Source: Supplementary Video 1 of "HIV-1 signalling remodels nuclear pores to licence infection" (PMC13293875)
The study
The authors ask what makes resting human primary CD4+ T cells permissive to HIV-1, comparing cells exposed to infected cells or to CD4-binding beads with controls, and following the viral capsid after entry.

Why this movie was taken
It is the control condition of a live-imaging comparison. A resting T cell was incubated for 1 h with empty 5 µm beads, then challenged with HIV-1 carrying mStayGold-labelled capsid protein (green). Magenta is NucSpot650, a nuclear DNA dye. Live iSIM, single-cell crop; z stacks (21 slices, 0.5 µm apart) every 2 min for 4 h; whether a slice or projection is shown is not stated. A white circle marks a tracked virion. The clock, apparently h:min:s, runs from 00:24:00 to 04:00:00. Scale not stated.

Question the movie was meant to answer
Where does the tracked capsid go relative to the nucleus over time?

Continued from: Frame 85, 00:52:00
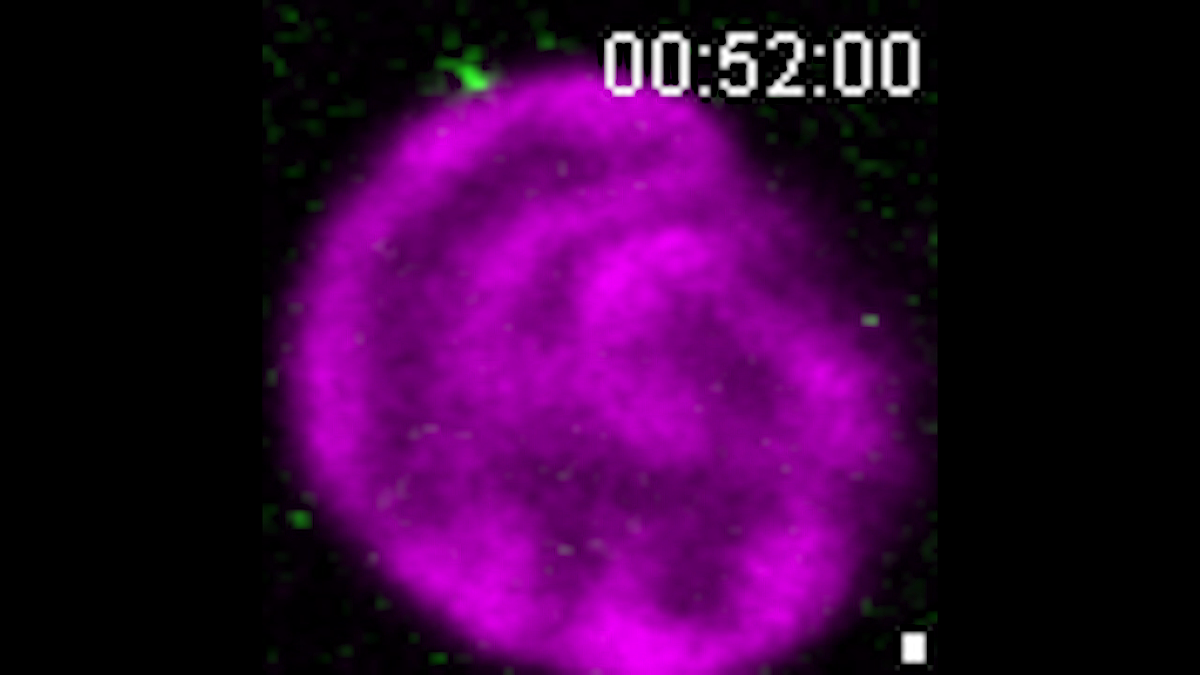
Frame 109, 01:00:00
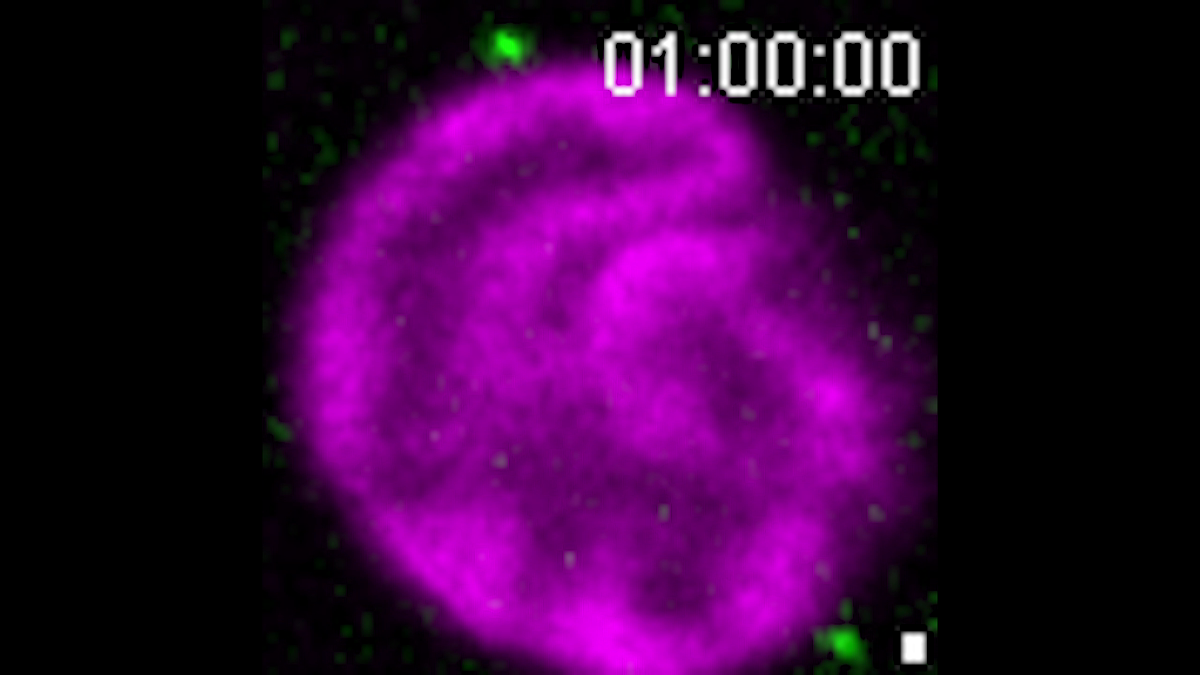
The authors' tracked virion is the late arrival at the nuclear rim: the white circle marks it briefly at 56 min. It is not moving inward. By 60 min it has become rounder and slid along the rim toward the notch, by about 8% of the nuclear width overall, with a small step back at 56, and a slightly wider dark gap separates it from chromatin. Rim chromatin turns the same way by about six degrees, mostly after 56 min, and the virion ends about six degrees along as well. Over this interval the whole cell may have turned and carried a particle held on its surface or in outer cytoplasm, although the virion took its first step at 54, before the chromatin turned, so the coupling is loose.

A second capsid-label particle appears outside the far flank at 56 min and shifts about four degrees in the same rotational sense, which supports shared turning. Neither docks nor enters.

The cleft reopens from 56 min as the upper lip extends, matching earlier cycles of rocking.

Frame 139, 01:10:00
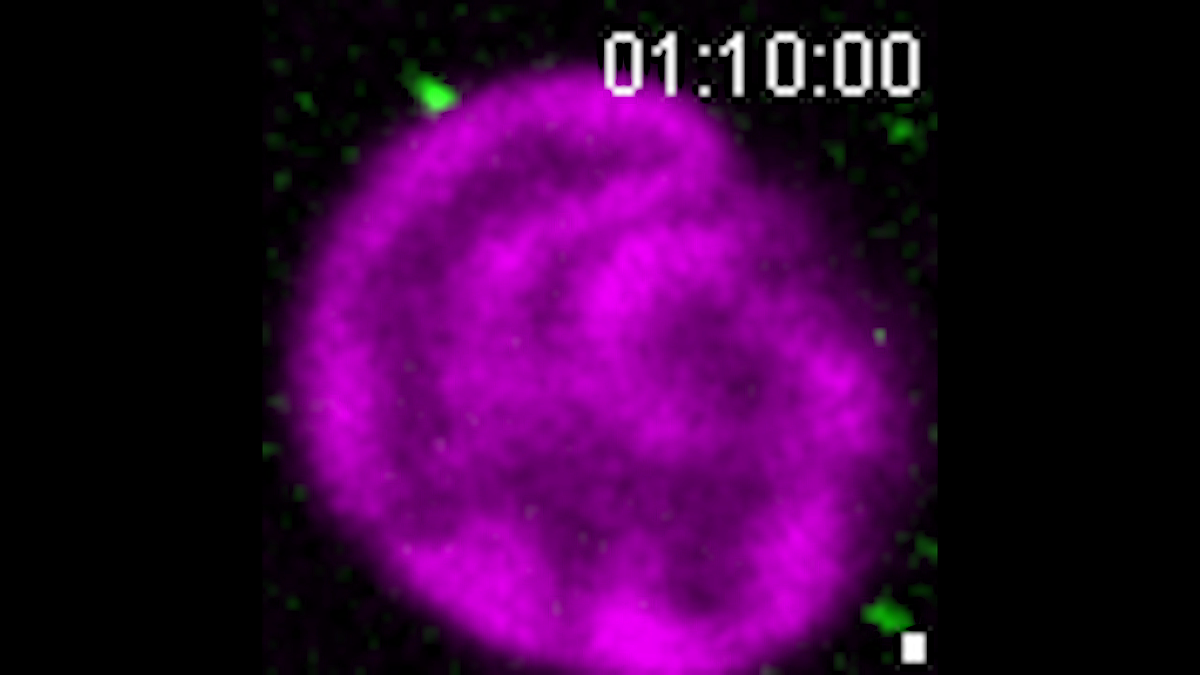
The cell appears to rock back, carrying its capsid-label particles away from their last positions without delivering either to the nucleus's interior. After little net change until about 64 min, rim chromatin and inner clumps turn opposite to the previous swing, by about seven degrees. The particle outside the far flank turns by a similar amount, about eight degrees, strengthening the case that whole-cell rotation carries surface or cytoplasmic particles.

The virion at the rim shifts mostly after 66 min, by about 15 degrees away from the notch. That is twice the chromatin's turn, so it probably also slides along the surface or in thin cytoplasm. It stretches into a head and an outward tail, as a moving particle, a small cluster or a virion on a membrane projection might. By 70 min its head abuts the blurred chromatin edge. This is one of its closest approaches so far, but contact in one view does not show docking.

The cleft's upper lip retracts again. The tiny point beyond the notched flank takes no part in the turn and keeps its distance from the one over the nucleus, as fixed camera points would.

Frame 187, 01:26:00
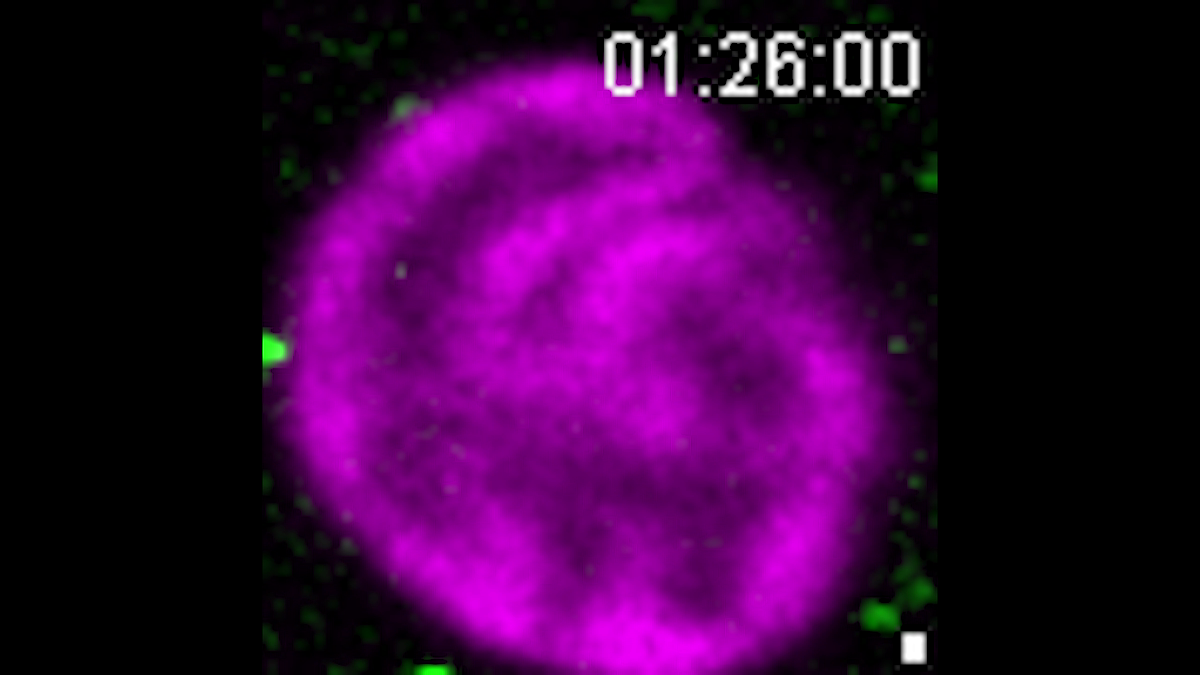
The virion fades from view and returns at the rim without any sign that it entered. By 72 min it has slid back toward the notch and slightly off the chromatin edge, so its contact at 70 min was transient, not stable docking. From 74 to 80 min only faint haze remains. At 82 a weak signal, and at 84 a compact spot with about two-thirds of its former brightness, appears just outside the chromatin about ten degrees farther from the notch; it dims again at 86, touching the chromatin blur. Movement out of focus and back fits this better than fusion dispersing the capsid label, which would not reverse, but a new arrival cannot be excluded.

Other virions or clusters probably arrive: a large, very bright one sits against the flank opposite the notch from 78 min, mostly leaving the crop by 86, and another abuts a neighbouring flank at 84. None crosses the chromatin edge.

The nucleus turns little overall, no more than about three degrees between frames. The cleft stays distinct until 80 min, then its lip retracts as before. The tiny interior speck that recurs from 80 min holds a constant distance from the point beyond the notched flank, so it is another view of the fixed camera points and not a capsid in the nucleus.

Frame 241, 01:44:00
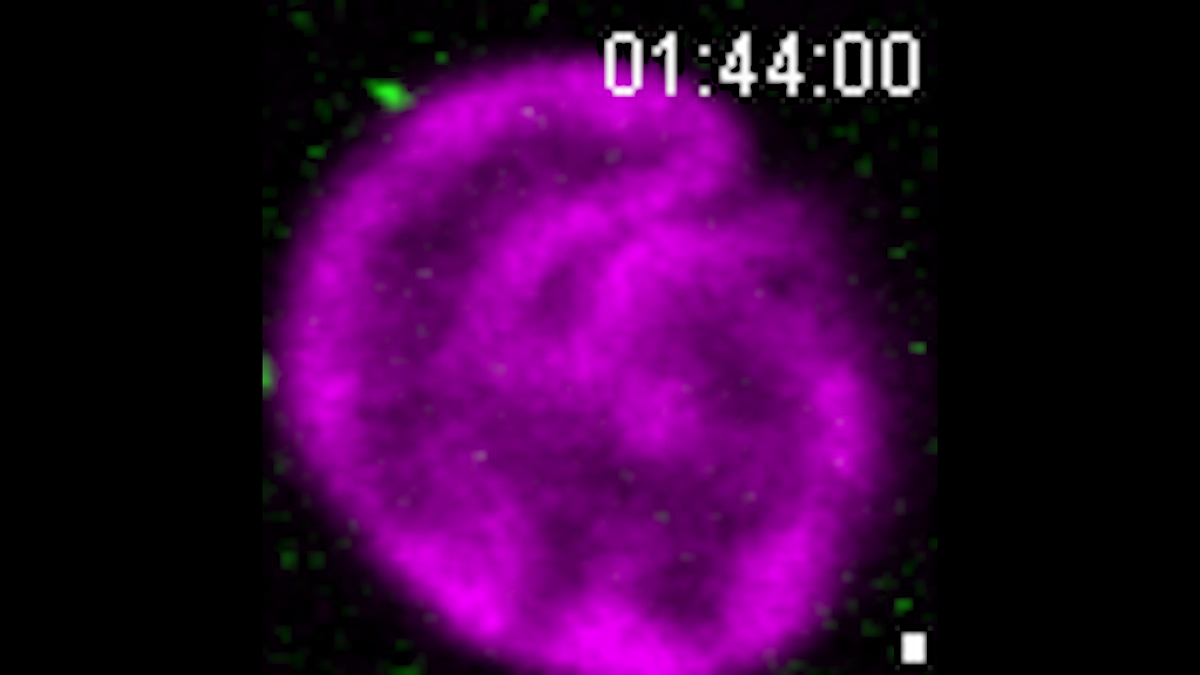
The rim virion persists outside the nucleus close to its place at 84 min. Its label stays weak until 92 min, brightens from 94 and is compact and bright by 104; recovery argues against fusion having dispersed it, although a new arrival cannot be excluded. At 94 min it moves about eight degrees away from the notch as the chromatin turns about six degrees the same way and the cleft's upper lip draws back. Chromatin and virion both return, by about nine degrees and slightly more, by 98, again suggesting shared rocking of the cell. Over the whole interval rim chromatin turns about five degrees toward the notch without it. The particle instead lies slightly farther out, so its coupling is loose, as for a virion on the surface or a membrane projection.

The rocking then almost stops: after 98 min the nucleus turns no more than a degree or so between frames. The cleft reopens and deepens without visible chromatin reorganisation. The faint interior speck that recurs in most frames still keeps its distance from the point beyond the notched flank, so it is not a capsid. Particles beyond the other flanks come and go at the crop margin. Nothing shows docking or entry.

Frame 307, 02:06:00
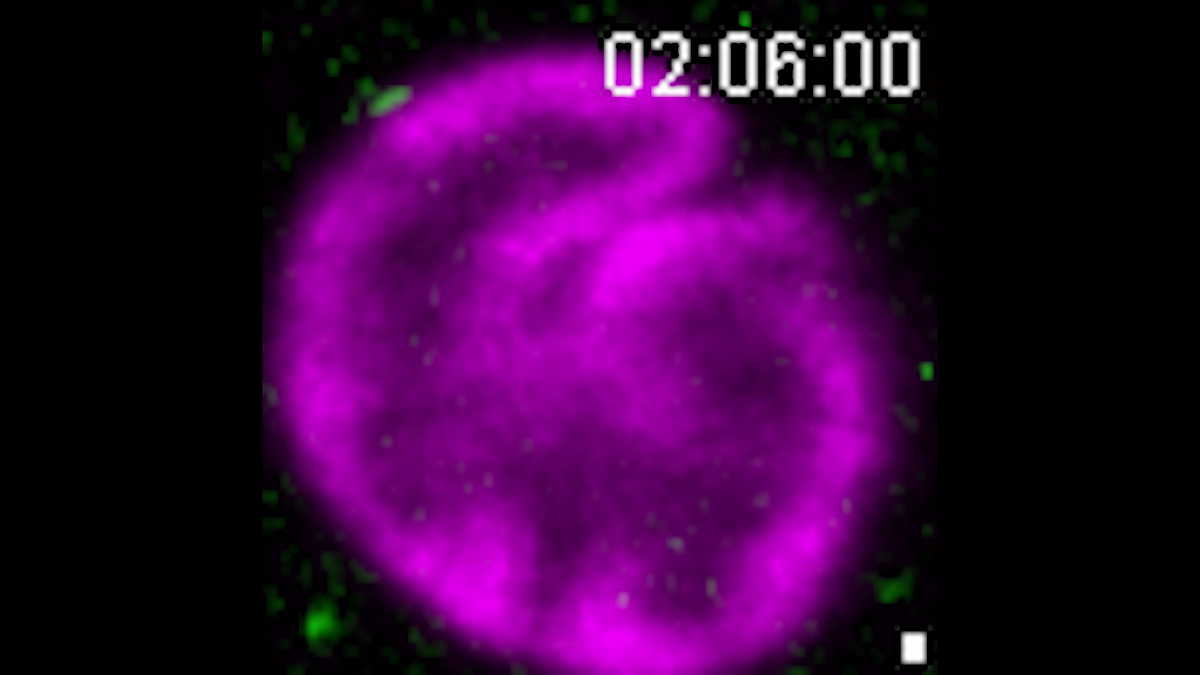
The rim virion comes up against the nuclear edge and stays there without entering. From 1:48 its gap to the chromatin closes, and from about 1:52 to 2:06 it lies within about 1% of the nuclear width of the blurred edge, overlapping it in several frames. This is its longest contact so far. A capsid held at a nuclear pore would look like this, but so would a particle on the surface of a cell whose cytoplasm is this thin, and it never moves over the chromatin. It edges toward the notch by 1:58, then drifts back, dims and elongates along the edge at 2:06.

The nucleus has almost stopped rocking: its rim turns about two degrees overall and keeps its general arrangement. The cleft remains distinct and its lower lip becomes a sharper, outward-reaching lobe, while the inner central clump loses definition, which modest flexing or tilting probably explains. The nuclear outline also spreads slightly, which may itself have closed part of the gap.

Another capsid-label particle appears outside the flank opposite the notch around 2:02 and brightens, perhaps a new virion arriving. The recurrent interior speck still shifts only in step with the point beyond the notched flank, as fixed camera points do. Nothing shows nuclear entry.

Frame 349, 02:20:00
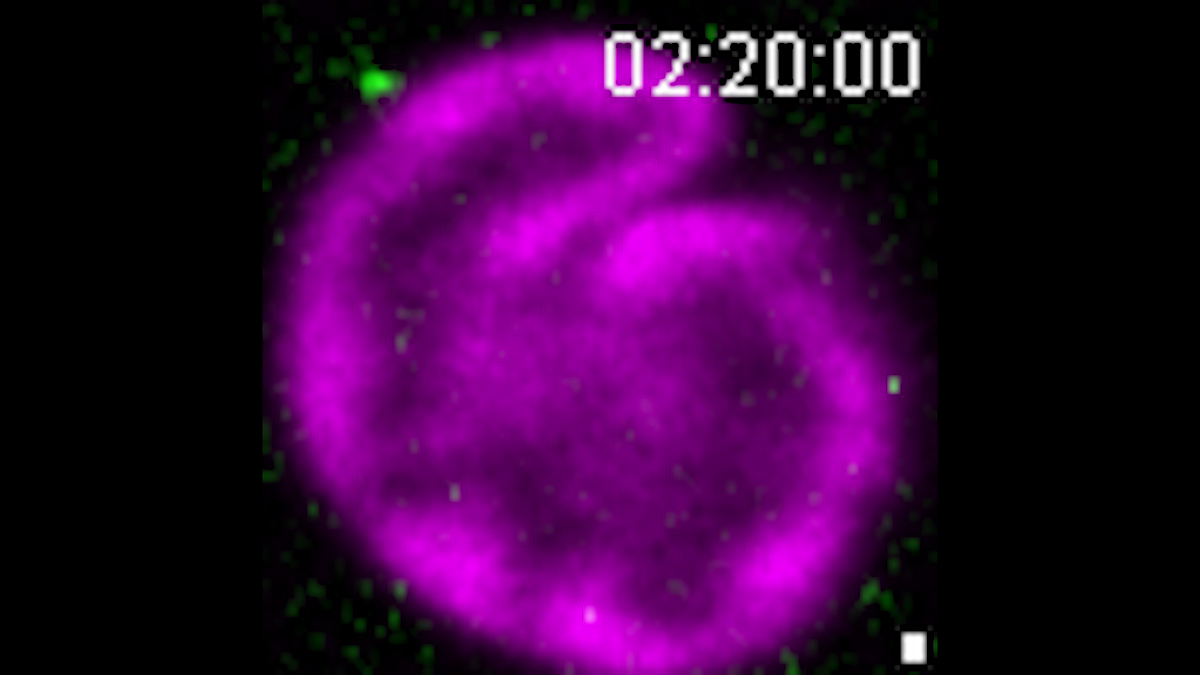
The rim virion ends its long contact with the nuclear edge and is still not entering. Its label stays hazy against the chromatin edge from 2:08 to about 2:14, then reappears by 2:18–2:20 as a bright, compact spot about 3% of the nuclear width farther out. A firmly docked or entering capsid should stay with the envelope, so the contact, some twenty minutes in all, was overlap or at most reversible. Going out of focus and back explains the fading best, as for a virion on the surface or a membrane projection, though a new arrival cannot be excluded.

The nucleus is nearly still until 2:16. It then shifts by about 5% of its width relative to the fixed camera points, with only a degree or two of turn, and the virion shifts with it by a similar amount. The cell, with its particle attached, probably moved as a body, although stage drift would look alike. The cleft looks narrower around 2:10–2:12, then opens sharply by 2:20 as its lower lip flattens, so the nucleus also changed shape or tilted and the cleft had not settled.

The particle opposite the notch largely vanishes by 2:10, having detached or left focus.

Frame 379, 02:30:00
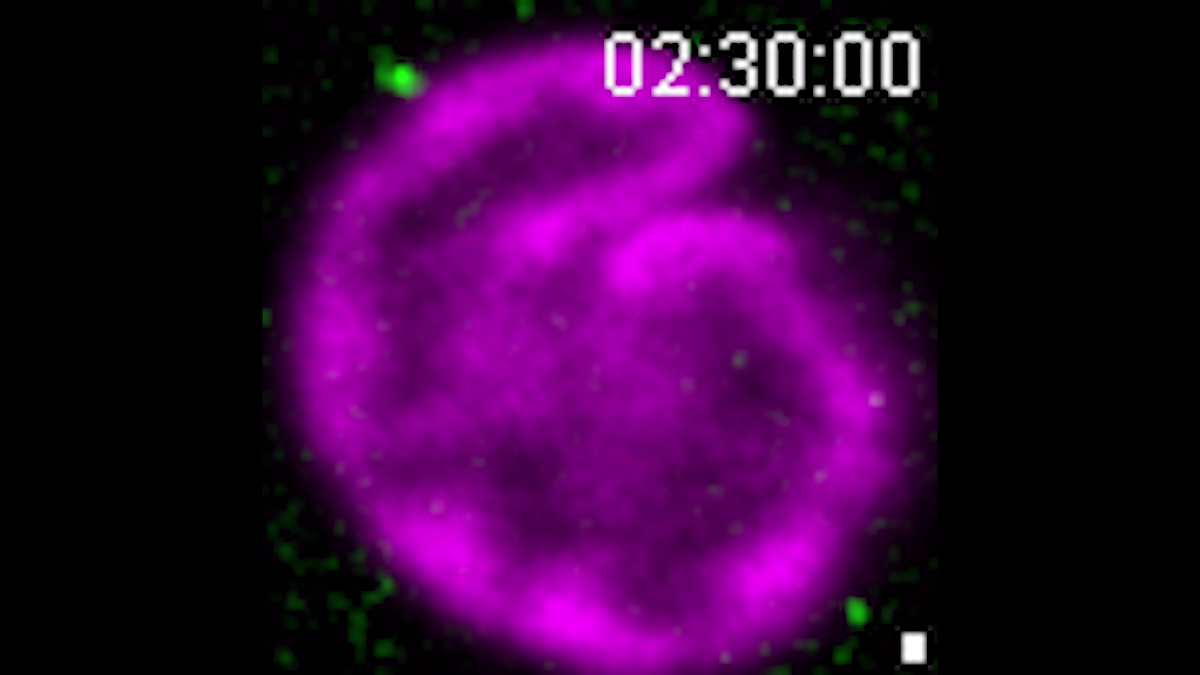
The cell is probably turning slightly as a whole, carrying the rim virion with it, while the capsid stays outside the nucleus. Rim chromatin turns about three degrees toward the notch. The virion advances the same way by about four degrees, mostly after 2:24, and stretches along the rim before becoming compact again at 2:30. It also comes slightly closer to the chromatin, but a gap remains, and this small step does not look like inward transport. The shared motion suits a particle held on the surface or in outer cytoplasm; modest sliding could add to it.

The cleft persists. Its upper lip reaches farther outward and its lower lip rounds again, while the chromatin blocks keep their order, so the envelope is probably flexing or tilting.

On the flank roughly opposite the virion, recurrent faint capsid label becomes a compact spot at 2:30, probably another particle settling or coming into focus. An interior speck seen only then is likely noise. No virion is circled.

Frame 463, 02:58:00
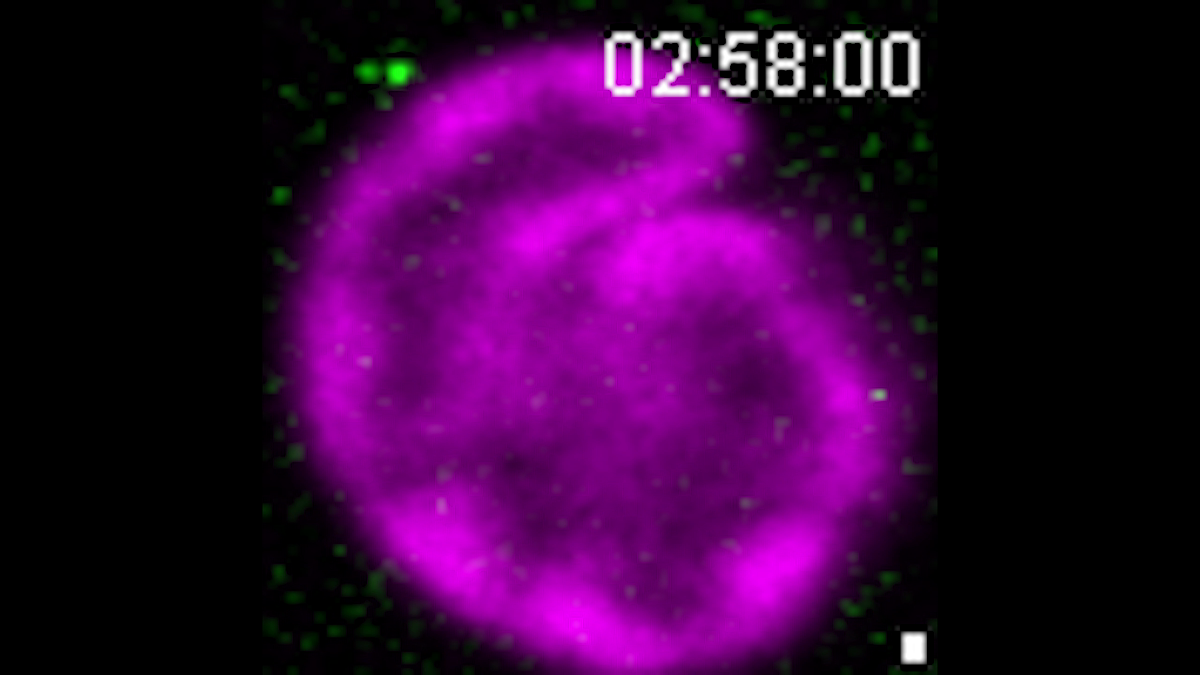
The cell has become quiet, and the tracked virion remains outside the nucleus. Over 28 minutes the rim chromatin hardly turns and the dense blocks keep their order, so the earlier rocking has probably weakened. The cleft persists. By 2:58 its lips lie slightly closer together and the channel beside the inner clump is less distinct, consistent with slight flexing or tilting.

The rim virion stays within about 2% of the nuclear width of its starting place and, if anything, ends slightly farther out. Its label broadens at 2:52, then resolves by 2:58 into a bright spot and a dimmer one on the side away from the notch. With its earlier tails, this favours two or more loosely associated particles, probably on the surface or a membrane projection. Movement during the z stack could also double one particle.

The particle opposite fades, returns and is absent by 2:58, so it had not settled as I suggested. A tiny spot overlapping the far rim stays fixed and flickers, matching the suspected detector point, not a docked capsid.

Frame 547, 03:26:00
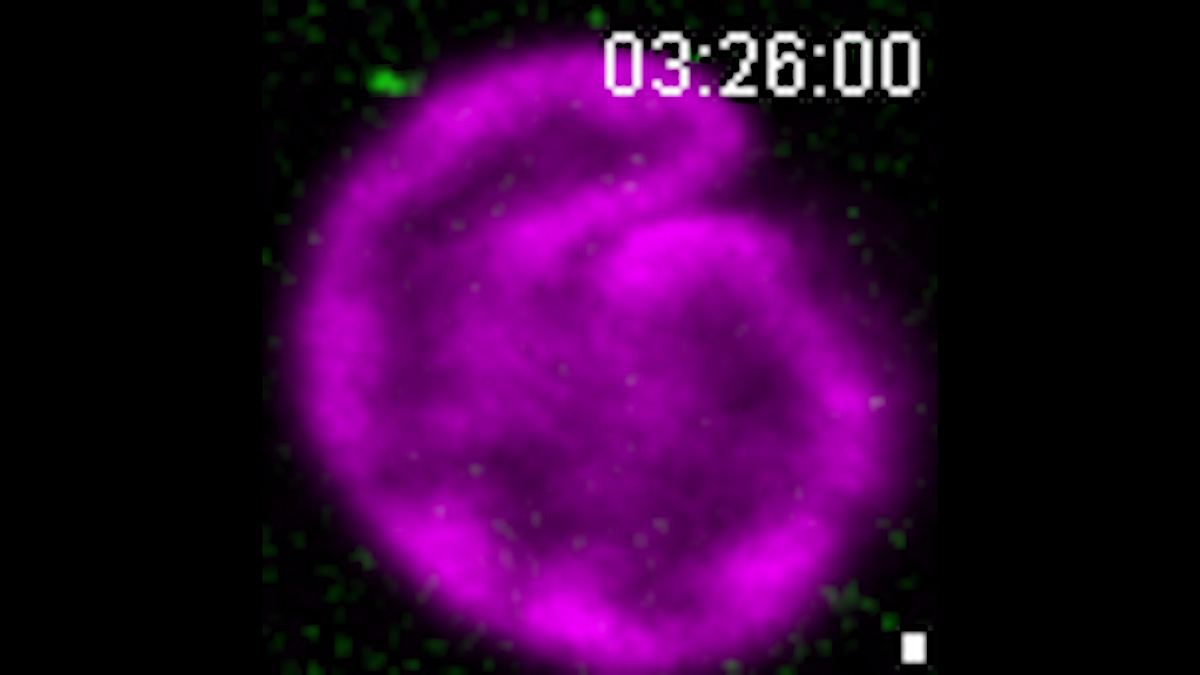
The resting cell stays quiet and the tracked virion remains outside the nucleus, now about 2 h 40 min after it first appeared. Rim chromatin turns by no more than a degree or so and the dense blocks keep their places. The cleft also stays open throughout, so it looks like a stable fold in this nucleus now that the rocking has stopped.

The virion's label loses roughly a third to half of its brightness at 3:06 and 3:16, spreading into haze, and recovers each time. Movement in depth explains this better than uncoating or bleaching, which would not reverse. Its brighter part lies away from the notch by 3:26, with a dim tail on the other side, the reverse of 2:58. That fits a small cluster that turns or flickers, but motion during the stack remains possible. Its gap to the chromatin stays at about 4–6% of the nuclear width throughout, with no trend inward; the small shift by 3:26 is along the rim.

A virion that never fused and a capsid stalled after fusion would look alike here. Specks over the nucleus do not persist beyond the fixed camera points.

